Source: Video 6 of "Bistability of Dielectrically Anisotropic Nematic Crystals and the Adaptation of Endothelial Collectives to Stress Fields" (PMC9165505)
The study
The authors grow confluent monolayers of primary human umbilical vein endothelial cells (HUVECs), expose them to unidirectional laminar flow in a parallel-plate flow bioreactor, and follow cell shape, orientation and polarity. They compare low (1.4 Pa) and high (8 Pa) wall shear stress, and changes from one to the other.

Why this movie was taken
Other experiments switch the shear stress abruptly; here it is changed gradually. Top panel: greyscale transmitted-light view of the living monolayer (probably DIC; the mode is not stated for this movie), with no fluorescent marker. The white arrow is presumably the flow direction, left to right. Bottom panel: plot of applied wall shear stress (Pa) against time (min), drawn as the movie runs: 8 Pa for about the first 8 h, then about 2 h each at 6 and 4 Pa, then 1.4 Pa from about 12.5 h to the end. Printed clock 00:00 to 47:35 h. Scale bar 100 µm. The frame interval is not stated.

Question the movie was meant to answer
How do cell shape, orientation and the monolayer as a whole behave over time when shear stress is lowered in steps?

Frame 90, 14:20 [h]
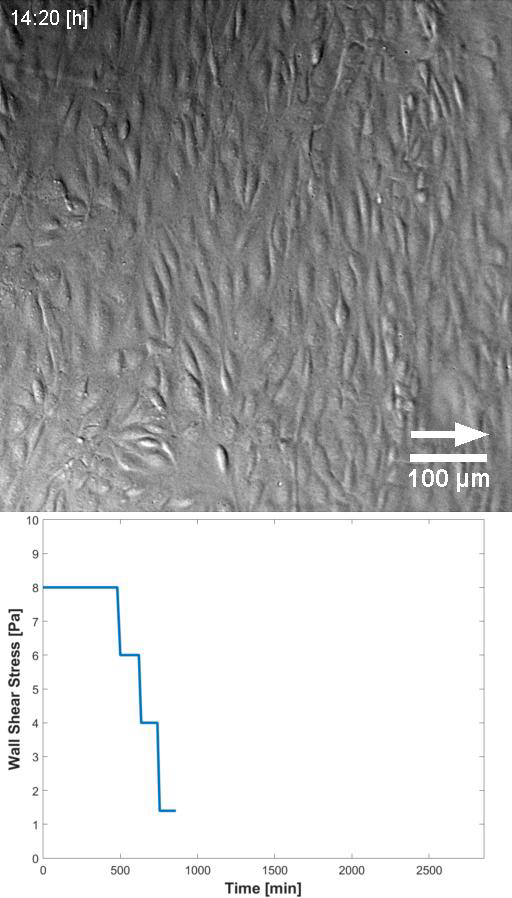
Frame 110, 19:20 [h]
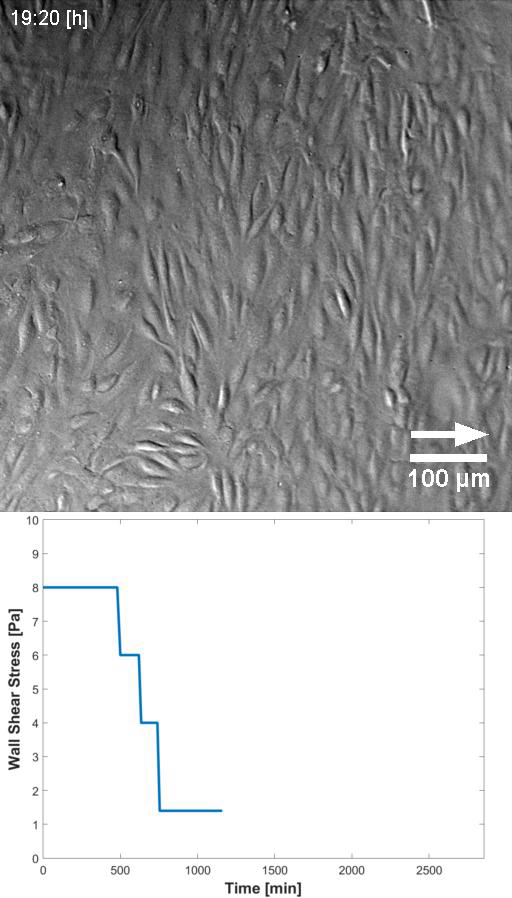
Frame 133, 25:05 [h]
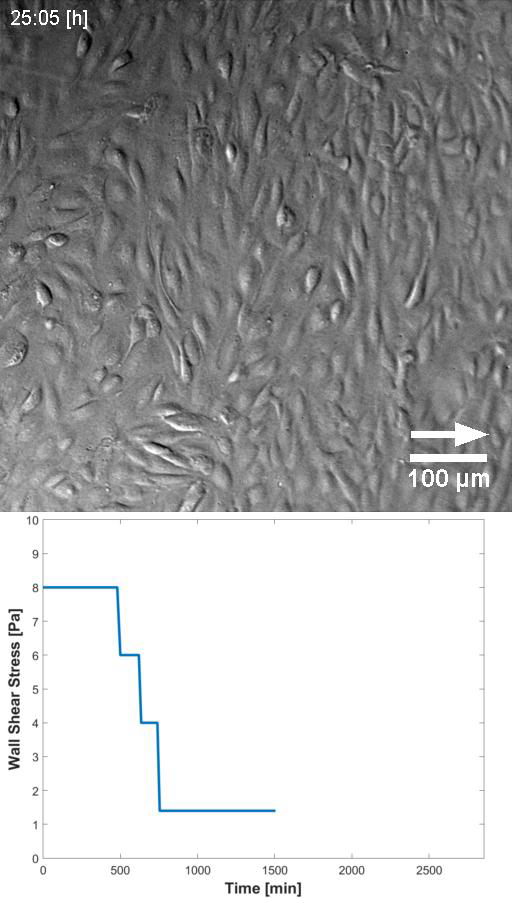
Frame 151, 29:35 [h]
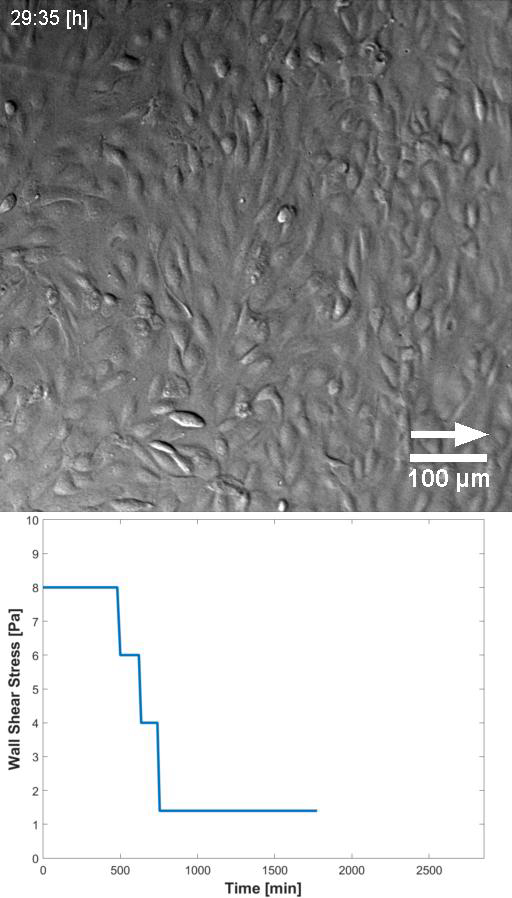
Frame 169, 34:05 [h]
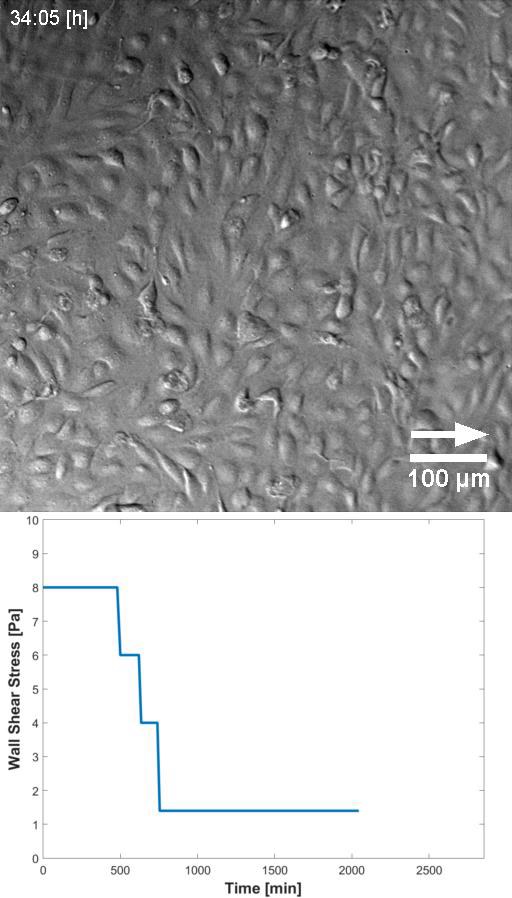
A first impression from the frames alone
The near-perpendicular order may sit at a balance point of the low-shear cue, which would explain the delay and the axis-free outcome without stored memory. Seen: the average axis keeps turning toward 90° through 6 and 4 Pa and into 1.4 Pa, stays there for hours, then breaks into mixed axes with no shared turn toward flow. Known from other work: HUVECs usually align with flow at about 1 to 2 Pa. Inference: if each shear level turns cells toward a preferred axis, a cell exactly across flow has no favoured way to rotate at 1.4 Pa. It would leave that axis slowly, and neighbours would leave in opposite senses. The gradual steps may have parked cells closer to this balance point than an abrupt drop would, which could fit the quicker realignment in the companion movie. This is an alternative to memory held in stress fibres and adhesions.

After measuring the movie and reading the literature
Flow-crossing cells mostly round up before losing direction
In one filmed sheet of vessel-lining cells, stepping down strong flow left cells lying across the flow for many hours; most cells that later left that axis rounded up first, and tilted cells did not tip further away as a balance point would require.

The first reader proposed that a monolayer lying across the flow sits at a balance point of the low-shear cue: no favoured way to turn, so a slow exit in both senses and no final axis.

The description holds, in one field. Corrected for one-sided microscope shading, the mean axis outside the lower-left fan goes from 144° at the start to 103° at the end of 8 Pa, 96° at the last step and 90° at about 16 h. It stays near 90° to about 30 h while order falls from 0.81 to 0.47, then 0.14 at 46 h. Elongated cells do not collect along flow. The authors plot this course in Fig S5a and describe it.

The mechanism predicts that a cell tilted from 90° tilts further the same way. Of 169 tilted cells, 62 did. Pooled slopes are -0.17, -0.20 and -0.23 over 6 h. Synthetic movies give about +0.8 for a balance point of 0.12/h, roughly what I infer from the paper's naive cells at 1.4 Pa, and at least +0.20 for 0.04/h. An instability of the expected strength would have been seen. In elongated cells alone a weak one, 0.04/h or less, is not excluded.

Shape changes first in most cells. Of 70 that left the axis, 59 rounded before tilting past 25° and 8 tilted first. At 4-6 h before leaving, 51 of 70 were rounder than matched stayers; at 10 h the difference was unclear (42 of 70, p=0.12). Only 21 of 263 observations of cells ending elongated had left the axis, against 65 of 201 of rounded cells. Part of this is built in, because round cells have poorly defined angles.

Three results lean the other way. Ten of 13 cells that left while elongated went the way they already leaned. Cells starting nearer 90° left later, and larger tilt went with larger turns (rho 0.19). Wandering to a threshold gives the first two trends too, but they are not evidence against a balance point.

Nor do the steps seem to park cells closer to 90°: I read about 78-80° before both the abrupt and the last gradual drop, yet the abrupt drop scatters cells within hours. Src inhibition prevents that, pointing to active remodelling (inference).

The authors' simulation contains such a plateau (Fig 4b,d), but it ends aligned with flow. Untested: what causes rounding, whether stored structure holds the axis, and whether that axis is attracting or merely neutral at 1.4 Pa. No other movie repeats the gradual switch.

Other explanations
Balance point of the low-shear cue (about 8%). For: mean near 90°; escapes in both senses; later escape for cells starting nearer 90° (median 33.6, 33.1, 31.1, 24.6 h for starts 0-6, 6-12, 12-20, 20-30°); same-side escape in about 29 of 43 escapers starting beyond 6° and 10 of 13 still-elongated escapers. Any random wander to a fixed threshold also gives these trends. Against: 62 of 169 moving further away; slopes at or below zero; among all 70 escapes only 38 were on the side held 10 h earlier (39 for 4 h); no flow-aligned population after 35 h at 1.4 Pa. Paper Fig 1d (naive cells near 20° by 8 h) implies roughly 0.12/h by my estimate. A weak version, 0.04/h or less, survives in the elongated-only data.

Perpendicular axis stays weakly attracting at 1.4 Pa (about 15% as main cause of the delay). For: negative slopes, 62 of 169, mean 96 to 90° across the last step. Against: shape loss plus angle noise reaches -0.17 in simulation; neighbour alignment could do the same.

Stored structure or memory: compatible with the best explanation, not separable here. PP1 holds shape and angle after an abrupt drop (Fig 4k,l), so leaving appears to need Src-dependent remodelling.

Parking closer to 90° by the gradual steps (about 5%): read from plots, mean folded angle is about 78-80° before both the abrupt drop (Fig 4l) and the last gradual step (Fig S5a), yet the abrupt drop loses order within hours.

Illumination or segmentation artefact (under 5%): the paper's own plot shows the same course.

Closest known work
Nearest: PMC9165505 (source, opened): same experiment, plotted mean angle, loss of order, and AR falling with angle after an abrupt drop. Left as new: signed per-cell test (62 of 169) and order of events (59 of 70 rounded first) in the gradual switch. 
PMC7960671 (opened by keyword): HUVEC alignment random, parallel or perpendicular with shear and VEGF dose; 24 h endpoint, no step-down. 
PMC12271748 (opened by keyword): HUVECs perpendicular at 30 dyn/cm2, Tie-2 dependent; endpoint, no step-down. 
PMC10229726 (opened by keyword): statistical model of orientation under cyclic stretch; different cue. 
PMC7005002 (abstract only): lymphatic cells perpendicular at maximum shear.

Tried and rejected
Raw Fourier axis: dominated by DIC shading, used only as a rough check in other movies. 
Escape time against starting angle alone: wander to a threshold gives the same trend. 
Neighbour turning correlation at 40 px: 0.11, 0.05, -0.06, 0.03, inside the shuffled range; no positive control was run, so a null here is weak. 
Single-window slopes: too noisy, so pooled with resampling by track. 
Event count is 75 in a check and 70 in a check because a check drops short end windows; the a check counts are used. 
Real-data positive control: in the 8 Pa phase cells at about +52° and +38° do turn back toward 90°.

